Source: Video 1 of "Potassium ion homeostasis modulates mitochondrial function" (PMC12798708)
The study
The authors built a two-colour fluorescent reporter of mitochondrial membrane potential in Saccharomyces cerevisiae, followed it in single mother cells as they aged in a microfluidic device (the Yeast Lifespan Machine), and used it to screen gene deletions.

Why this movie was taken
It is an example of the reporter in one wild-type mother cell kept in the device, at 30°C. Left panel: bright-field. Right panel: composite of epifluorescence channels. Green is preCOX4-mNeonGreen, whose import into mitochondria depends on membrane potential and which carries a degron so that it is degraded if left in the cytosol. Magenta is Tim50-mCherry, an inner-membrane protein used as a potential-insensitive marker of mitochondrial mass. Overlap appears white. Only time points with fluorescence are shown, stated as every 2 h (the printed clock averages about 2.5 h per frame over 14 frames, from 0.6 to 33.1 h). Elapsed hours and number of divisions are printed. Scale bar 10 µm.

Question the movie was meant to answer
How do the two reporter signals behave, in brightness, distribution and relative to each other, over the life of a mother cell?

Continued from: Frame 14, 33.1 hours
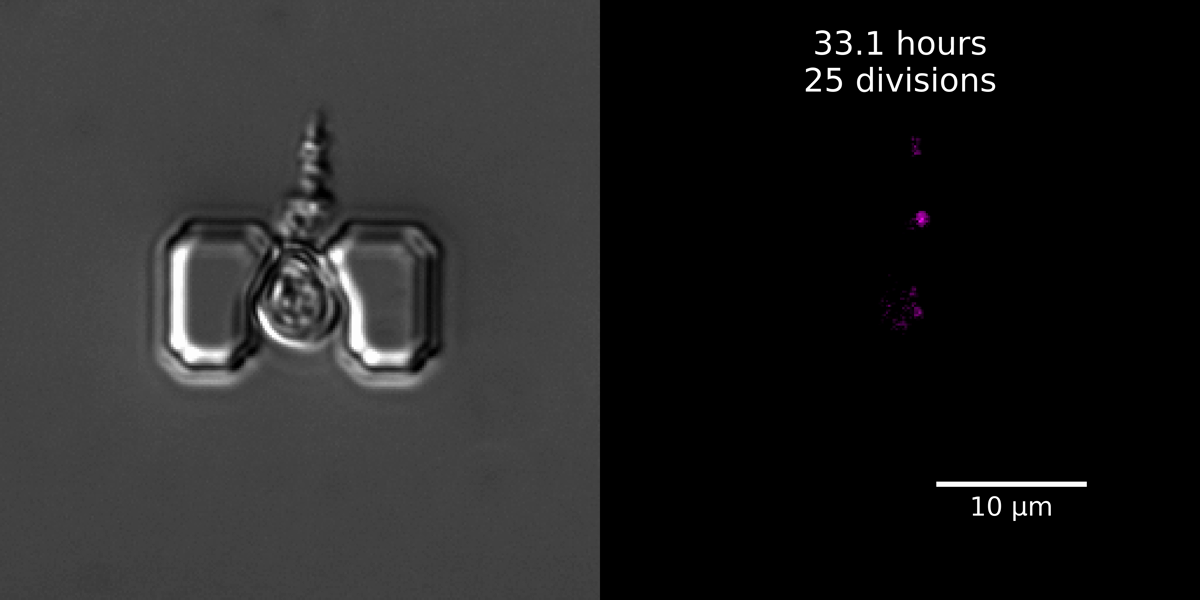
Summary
The budding yeast mother repeatedly divides her mitochondria between herself and her daughters. Membrane potential drives preCOX4-mNeonGreen import, while Tim50-mCherry marks mitochondrial membrane. Until 20.6 hours she divides about once an hour (21 divisions), apart from a slow stretch before 8.1 hours, and her mitochondria change from a double-labelled tract to shifting clumps and short pieces. Several buds or daughters carry both markers. A broad mNeonGreen haze, probably unimported precursor, is most extensive at 10.6 hours but largely gone by 13.1.

At 18.1 hours the balance in mother and bud has shifted toward Tim50. By 20.6 hours Tim50 is bright and only a remnant of mNeonGreen is left; at 23.1 hours there is a faint trace, and from 25.6 hours none is detectable, although Tim50 persists. This probably reflects reduced potential, and falling import would also explain why no haze accumulates if the degron clears precursor. Division then slows: two divisions between 20.6 and 23.1 hours, one by 25.6 and one more by 28.1, while she keeps growing. She makes an elongated bud by 30.6 hours, but no further division is counted. By 33.1 hours she is dead, shrunken and granular, after 25 divisions.

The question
The movie answers partly. The two signals overlap strongly and are about equal as displayed at first (0.6 hours). From 5.6 to 15.6 hours the balance leans toward mNeonGreen, with displayed mNeonGreen about two to three times Tim50 over all cells in view; part of this is haze, and it fluctuates without a steady trend. Both signals in the mother dip at 15.6 hours, when much of the labelled material is in the bud. The markers then separate: the ratio falls to about 0.7 at 18.1 hours, 0.2 at 20.6 and 0.01 at 23.1. Tim50 shows no matching fall: it rises in the mother from 15.6 to 20.6 hours, then persists with large fluctuations as a peripheral crescent or strand (dim at 28.1) before scattering at death (33.1). The mNeonGreen-to-Tim50 ratio therefore falls late in life, starting while she still makes three divisions per 2.5 hours and before the clear slowing. Reduced potential is the likeliest reading, but reduced reporter synthesis, altered turnover or bleaching could contribute. One focal plane, saturated bright spots and display scaling prevent firm conclusions about total mass or complete depolarization, and one cell cannot establish cause.

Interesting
1. The young mother and an attached bud or daughter show mNeonGreen haze with little Tim50 (10.6 hours). Precursor synthesis may sometimes outrun import and degradation, so total mNeonGreen would overstate potential. I am moderately sure. Z-stacks, a cytosolic marker and a synthesis shut-off would test it.

2. At 23.1 hours the elongated bud or daughter carries bright Tim50 with only a faint trace of mNeonGreen in one piece, unlike earlier ones. Daughters of old mothers may inherit poorly polarized mitochondria. The pattern is clear, but its meaning is uncertain from one cell. Retaining such daughters and imaging them with a potential-sensitive dye would show whether they recover or become petite.

3. The last bud elongates but is not counted as dividing, and the mother dies with a collapsed remnant at the neck (30.6–33.1 hours). A late cell-cycle delay followed by loss of wall or membrane integrity is possible, with low confidence. Nuclear, septin and DNA-damage markers, viability dye and faster imaging would test it, as would morphogenesis-checkpoint mutants such as swe1Δ.

